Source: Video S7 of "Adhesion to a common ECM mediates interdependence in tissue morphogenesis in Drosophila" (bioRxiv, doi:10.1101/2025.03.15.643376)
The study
The authors ask whether the dorsal movement of the main tracheal tubes (dorsal trunks) and the closure of the overlying epidermis are linked during embryogenesis, using live imaging, genetic perturbation and laser cutting.

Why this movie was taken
To probe mechanics, a femtosecond two-photon laser (950 nm, a single cycle in a single 1 µm z-slice) was used to cut small regions of tracheal cells in living embryos. Targets were trunk cells that extend protrusions towards the epidermis and, for comparison, terminal (tip) cells of the dorsal branches. Tracheal cells express Utrophin::GFP under btl-gal4, which labels filamentous actin; the images are shown in inverted greyscale, so darker means more signal. Title cards appear in the file; the opening one reads "Laser micro-dissection: Trunk cells". A tip-cell clip probably follows, but which cell type the final frame shows is unsure. Zeiss LSM 780, 63x oil objective. The printed clock is in seconds ("seg"), reading 43.7 in the last frame; it may restart between clips. Scale bar in the last frame 5 µm.

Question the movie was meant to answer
What, if anything, happens to the labelled tracheal cells after the laser cut, where and how fast?

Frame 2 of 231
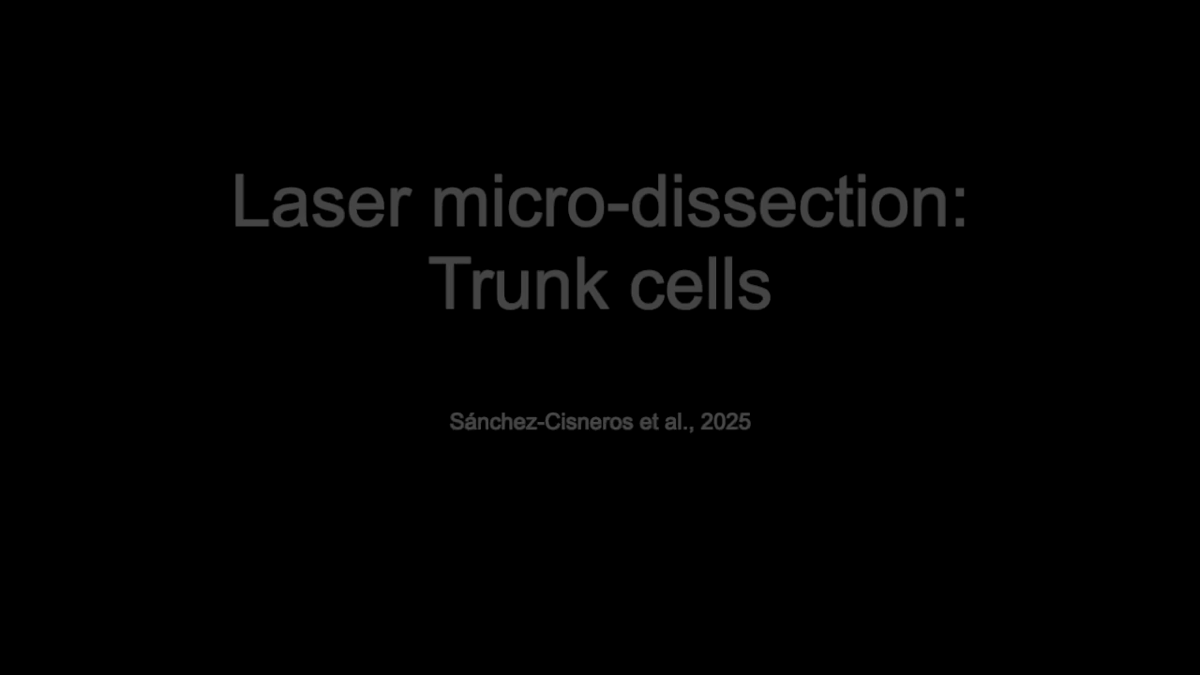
The tracheal system of the Drosophila embryo is an epithelial tube network. Its main tubes, the dorsal trunks, run along each side of the body, and dorsal branches climb from them toward the dorsal midline, led by tip cells that include the terminal cells. During dorsal closure the overlying epidermal sheets also move dorsally. Some trunk cells extend actin-rich protrusions toward this epidermis, so the trunk might be pulled by the epidermis, by its own branches, or by both.

Utrophin::GFP, driven only in tracheal cells, binds filamentous actin and should report the cortex and protrusions that could bear such force. The laser cut asks whether they do. In other tissues, severing a structure under tension makes the freed ends spring apart within seconds, fastest at first, with a speed set by tension and by viscous drag. A slack structure would barely move, and a later, slower change would suggest active actin remodelling or wound response instead. Loss of signal at the cut alone could be bleaching, so displacement of neighbouring actin is the telling evidence.

The tissue's state is still unknown: this frame is only the card naming trunk cells as the first target, with no cells in view.

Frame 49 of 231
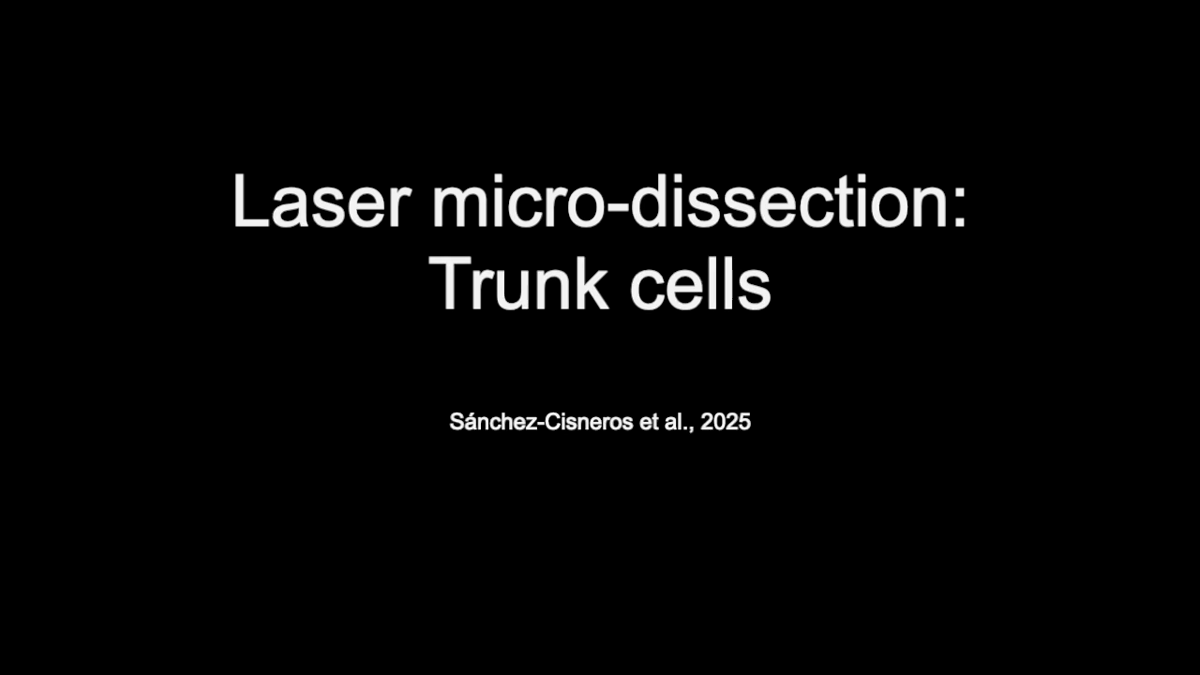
The trunk cells have not yet come into view: the title card is still showing, so this interval says nothing about their actin, their tension or their response to a cut. No biological time can be read from it either, because the experiment's own clock has not appeared.

When the cells do appear, the state of their protrusions before the cut will matter as much as what follows. Actin-rich protrusions in other migrating cells extend and retract by themselves over tens of seconds to minutes, so a retraction counts as recoil only if it starts at the cut, points away from it and outpaces that normal turnover. Direction should help too: if trunk cells are pulled through their contact with the epidermis, the trunk-side stump would probably spring back toward the trunk.

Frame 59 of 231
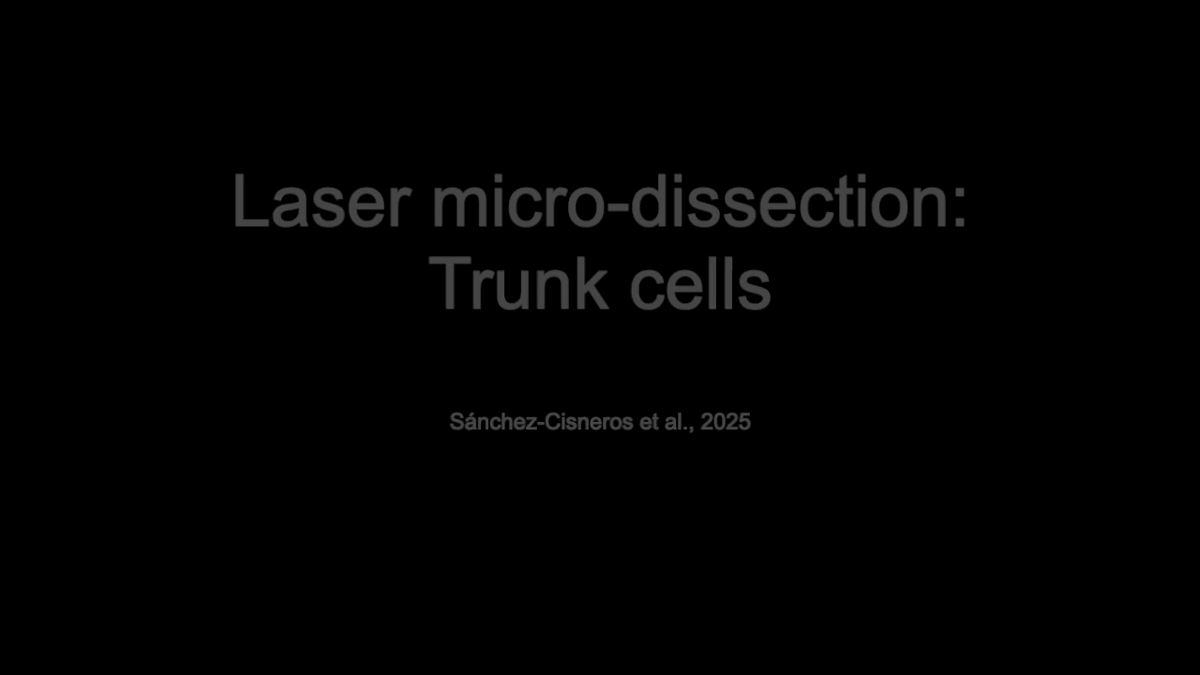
The trunk cells are still out of view. Only their title card is fading, so the dimming is an edit and not a loss of Utrophin::GFP, and the tissue's state before and after the cut remains unknown.

One point about the coming test follows from the cut itself. The laser acts in a single pass through one 1 µm slice, so it may sever a thin protrusion completely but only nick a thicker cell body, leaving cortex above and below to keep carrying load. A small displacement would therefore not prove that a trunk cell was slack; it could also mean that the cut was incomplete. Conversely, actin that vanishes from the plane soon after the cut could have sprung out of focus instead of disassembling. Neighbouring tracheal cells that stay in focus and shift together would be the more reliable sign that tension had been released.

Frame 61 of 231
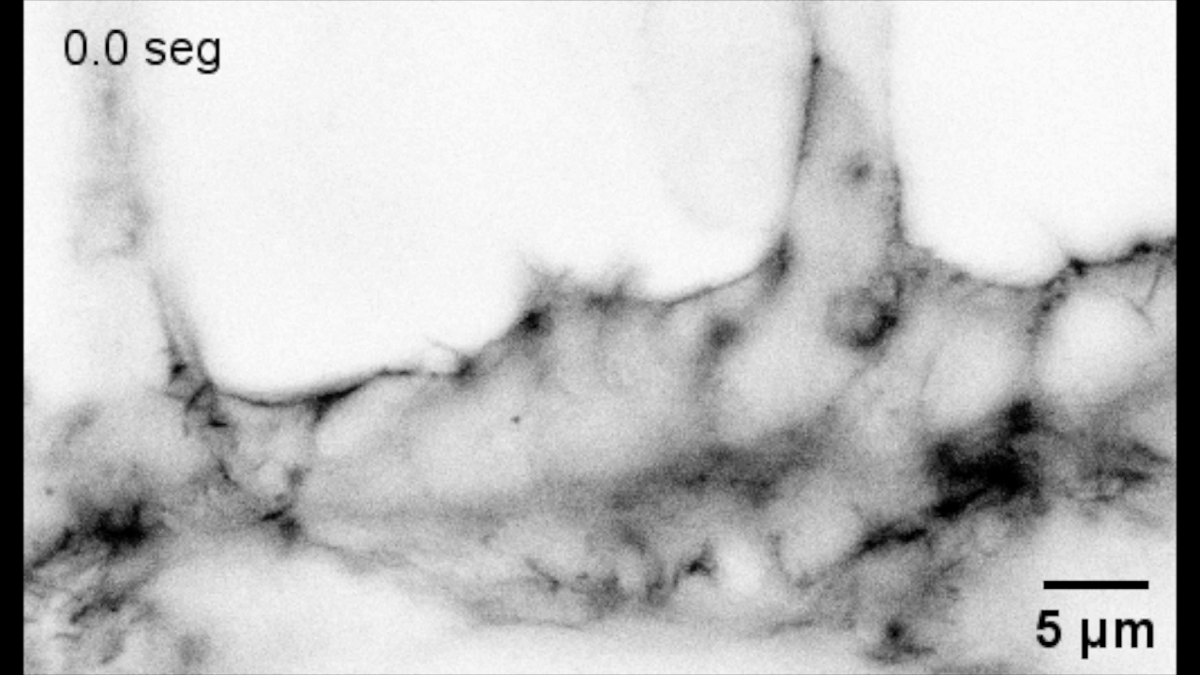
The trunk cells are now in view and look like a continuous actin-lined epithelium, with no obvious gap, so this is probably the state before the cut, although the clock's 0.0 s could mark either the start of imaging or the cut itself. Two stalks leave the trunk on the same side and are probably the bases of dorsal branches, which would make that side dorsal. Utrophin::GFP marks a thin actin cortex along this edge, which curves inward between the stalks. Such arcs often form where a contractile edge is held at fixed points, but shape alone cannot prove tension.

Between the stalks, the edge carries short, fuzzy actin projections, and finer, spikier actin fills the opposite side of the trunk. Either could be protrusions reaching out of the cells, but the unlabelled epidermis hides any contact. The densest patches are probably overlapping cortex or protrusion bases. Pale rounded areas are probably nuclei or other actin-poor cell interior. This is the baseline for judging recoil.

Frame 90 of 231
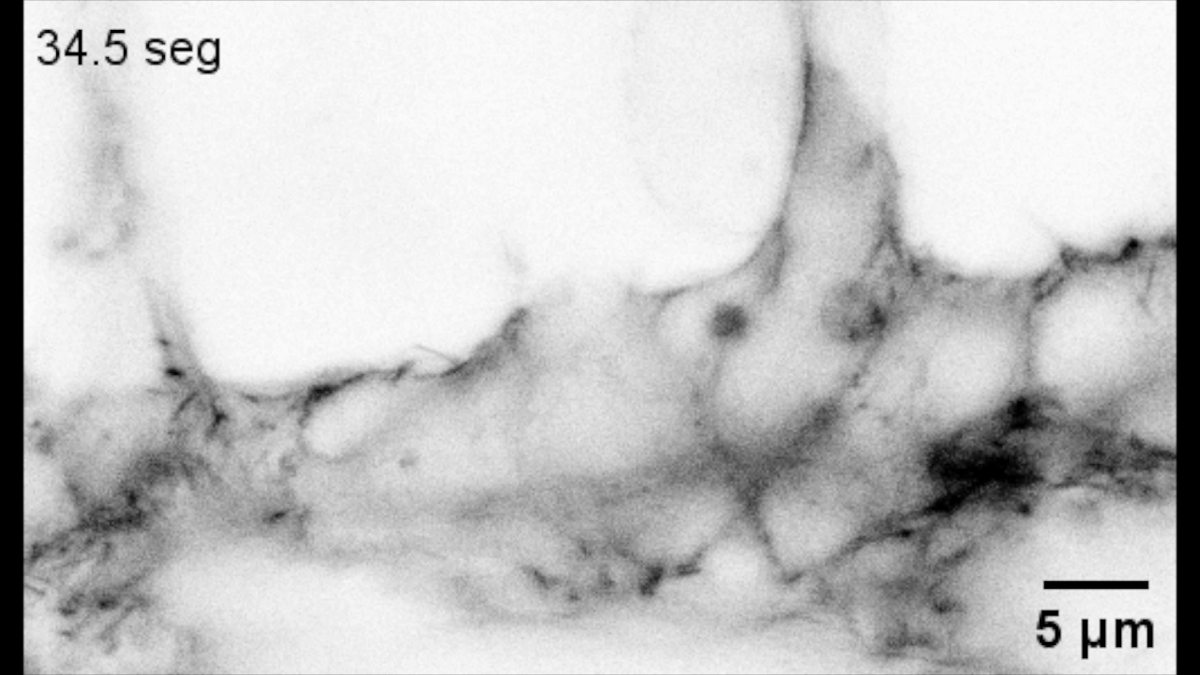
The trunk cell between the two stalks is cut through its dorsal projections, and nearby tissue jerks slightly toward the trunk, as expected if those projections were pulled dorsally. They persist at 9.2 s, when a box marks the target, and are gone at 11.5 s. In that one interval actin just below the cut shifts about 0.1 µm ventrally and a dense actin spot about 0.2 µm, while the distant trunk moves far less. The shift is small, and the spot soon reverses.

A slower parting follows. The tip of one projection survives beyond the cut as a faint strand, and its gap from the cell edge grows from about 1.2 to 1.6 µm by 34.5 s. The dense cortex on one side of the cut moves about 0.9 µm away from the stalk-side cortex, which rises about 0.5 µm dorsally. Distant edges shift less and together, so lateral drift alone cannot explain this, although the dense end also fades and focus may contribute. No actin gathers at the pale edge.

Deeper in the trunk, the broad actin band gives way to a sharper, Y-shaped cell boundary, mostly by 16.1 s, probably because the trunk shifted in depth, by released tension or by focus drift.

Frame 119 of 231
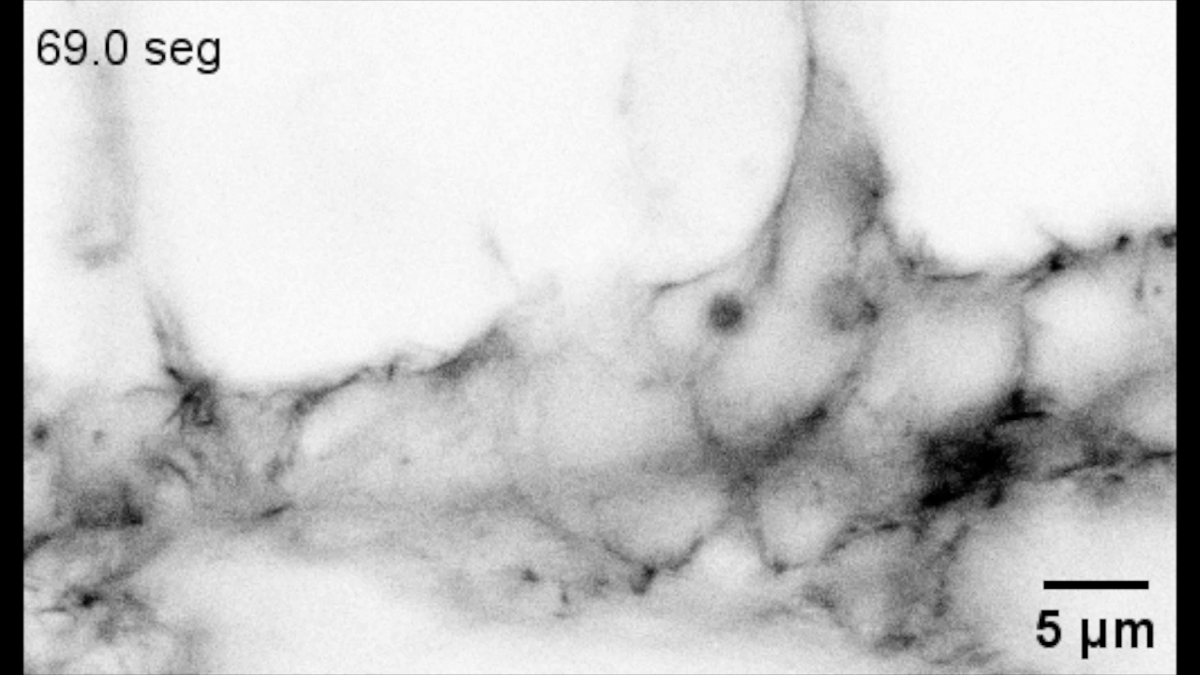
The cut trunk cell goes on parting slowly between 34.5 and 69.0 s and does not visibly repair. The severed projection tip moves farther dorsally while the dense end of the cortex below it withdraws about 0.9 µm, so the gap between them grows from about 1.6 to 3 µm. The stalk-side cortex and the nearby actin spot move only about 0.4 µm, little more than the distant trunk.

The parting of the two cortical sides is slower than just after the cut, which fits viscous relaxation of released tension. The dense end is also fading, however, so actin turnover or loss of focus may exaggerate its withdrawal. A faint thread seems to run from the severed tip back toward the cell edge, perhaps a thin remaining tether. No dense actin cable forms; in other epithelia actin often gathers at wounds within a minute or so, though sometimes later.

Deeper trunk cells gain clearer rounded outlines as the loose actin between them thins, probably because the optical section is drifting through them. Uncut neighbours keep remodelling their actin: short spikes appear along one dorsal edge.

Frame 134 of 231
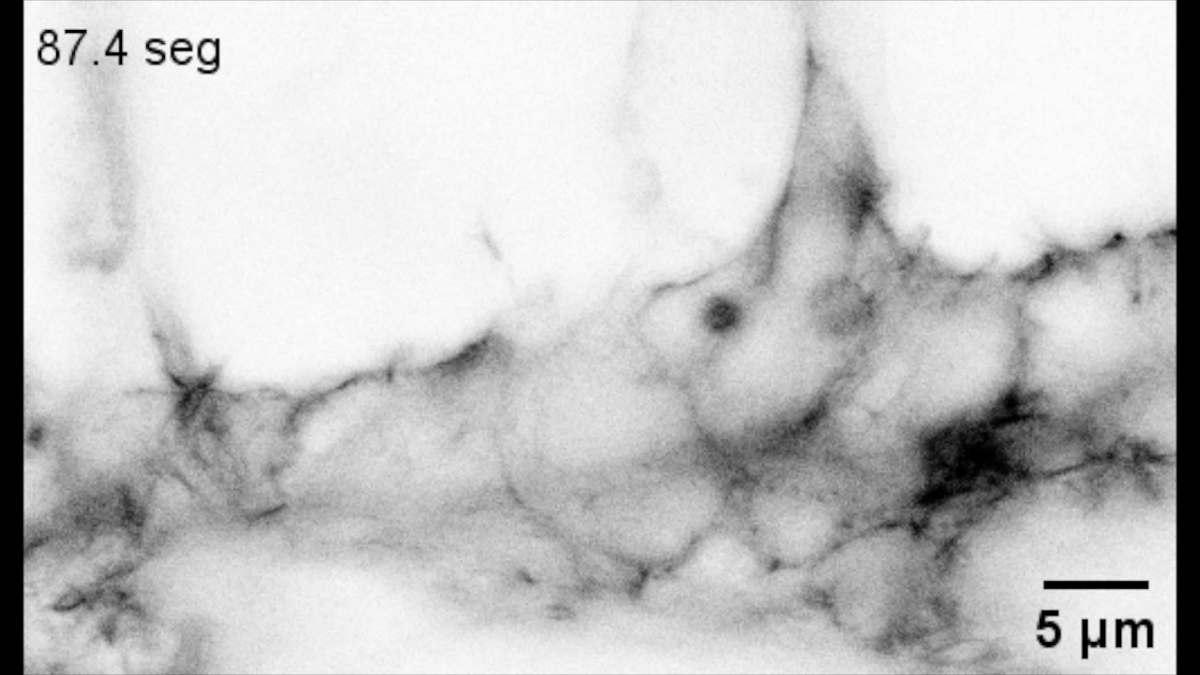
The cut trunk cell keeps its edges apart nearly a minute and a half into the clock, and the parting is slowing. Between 69.0 and 87.4 s the two cortical sides separate by only about 0.25 µm more, while the severed projection tip moves about 0.5 µm dorsally and stands about 3.4 µm from the withdrawn cortex. The strand now looks sharper and denser, so it has neither collapsed nor disassembled, and is probably still attached to something outside the cell. The withdrawn cortical end also looks denser but does not return toward the cut, so its earlier fading was partly turnover or focus while its displacement lasted. The dorsal edge between remains pale, without a dense actin rim, and the nearby actin spot moves only about 0.2 µm.

Uncut neighbours keep reorganising their actin. Utrophin::GFP gradually concentrates on one side of the nearer stalk's base, and short spikes replace part of the smooth dorsal cortex beside it, consistent with local actin assembly. Meanwhile the rounded boundary below the stalk blurs while a boundary beneath the cut sharpens, so some change still probably comes from depth drift.

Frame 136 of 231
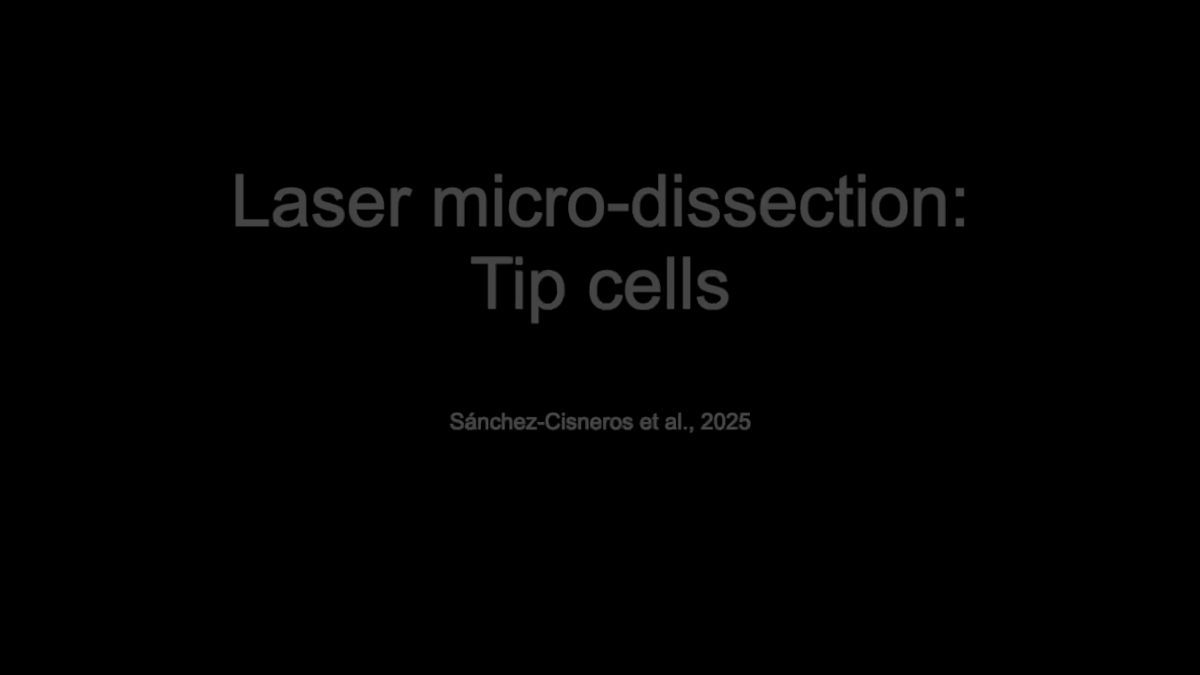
The trunk cells have left the view and the tip cells are named as the next target, so this interval shows no actin response. The trunk clip ended with a severed projection tip standing apart from its cell, after a small early jerk and a slow parting, and with no clear repair.

Tip cells make a useful comparison because they lead each dorsal branch. In earlier work on these branches, an FGF signal at the tip was proposed to generate a pull that drives the stalk cells behind to elongate and rearrange (PMC7729023). If that tension is present here, a cut tip cell should part quickly, with its stalk side retreating toward the trunk and any anchored front staying dorsal. Little movement would suggest low tension, an incomplete cut or firm attachment to surrounding tissue.

A larger recoil than in the trunk would not by itself mean greater tension: a slender tip cell is probably easier to sever within one thin slice, and meets different drag, than a cell embedded in the trunk wall.

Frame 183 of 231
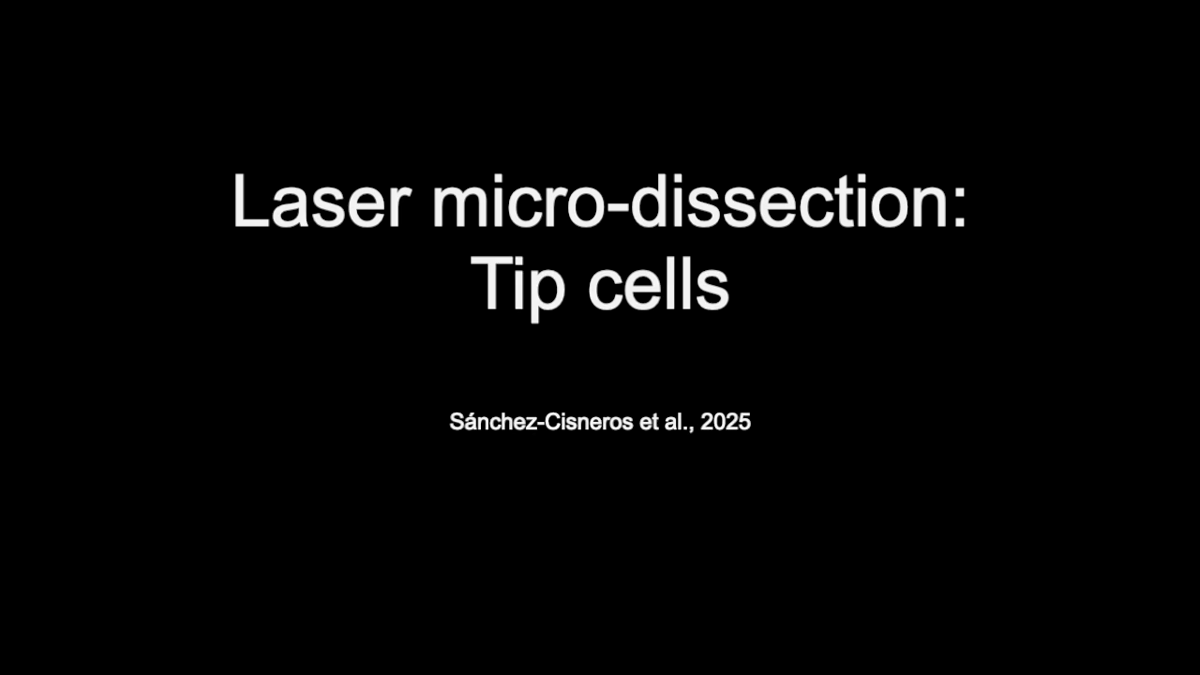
The tip cells have not yet come into view: only their title card is showing, so this interval says nothing about their actin, their tension or their response to a cut. The trunk clip's clock had already passed 43.7 s, the reading expected in the last frame, so the clock probably restarts for the tip cells and that last frame probably shows them.

When they appear, their own protrusive activity will need separating from recoil. In earlier work, dorsal branch tip cells constantly extended and withdrew actin-rich filopodia, so the loss of a few filopodia after the cut would not show released tension. Retreat of the cell body or the stalk behind it, starting at the cut and slowing with time, would be stronger evidence. Filopodia that keep moving would suggest that the cell survived the laser.

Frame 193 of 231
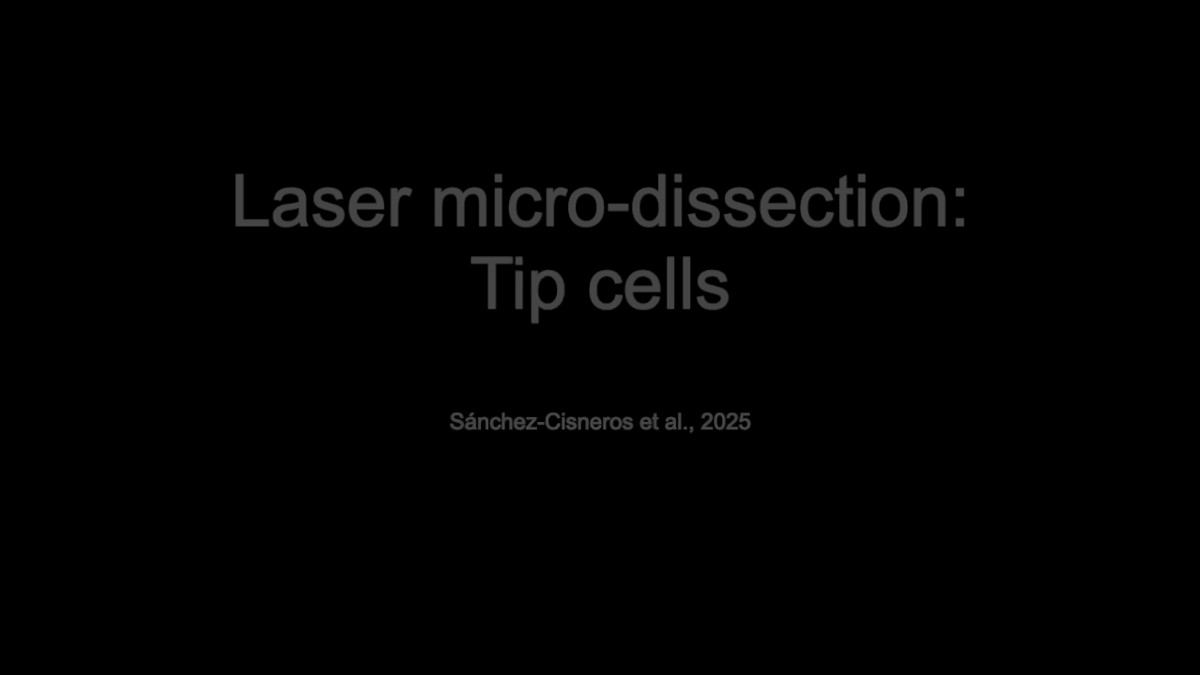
The tip cells are still out of view. Only their title card is fading, so the dimming is an edit and not a loss of Utrophin::GFP, and their actin and tension remain unknown.

The coming clip's length limits what it can show. If its clock restarts, ends at 43.7 s and the cut comes about 10 s in, as in the trunk clip, about 30 s of response will remain. That covers the early recoil, whose initial speed is what reports the tension just before the cut (PMC10366990). It is probably too short to judge wound repair, since actin often takes a minute or more to gather, so a missing actin rim would say little. A fair comparison with the trunk should use the same interval after each cut: there the tissue first jerked about 0.1 to 0.2 µm toward the trunk, then its two cortical sides parted by nearly 1 µm over some 20 s.

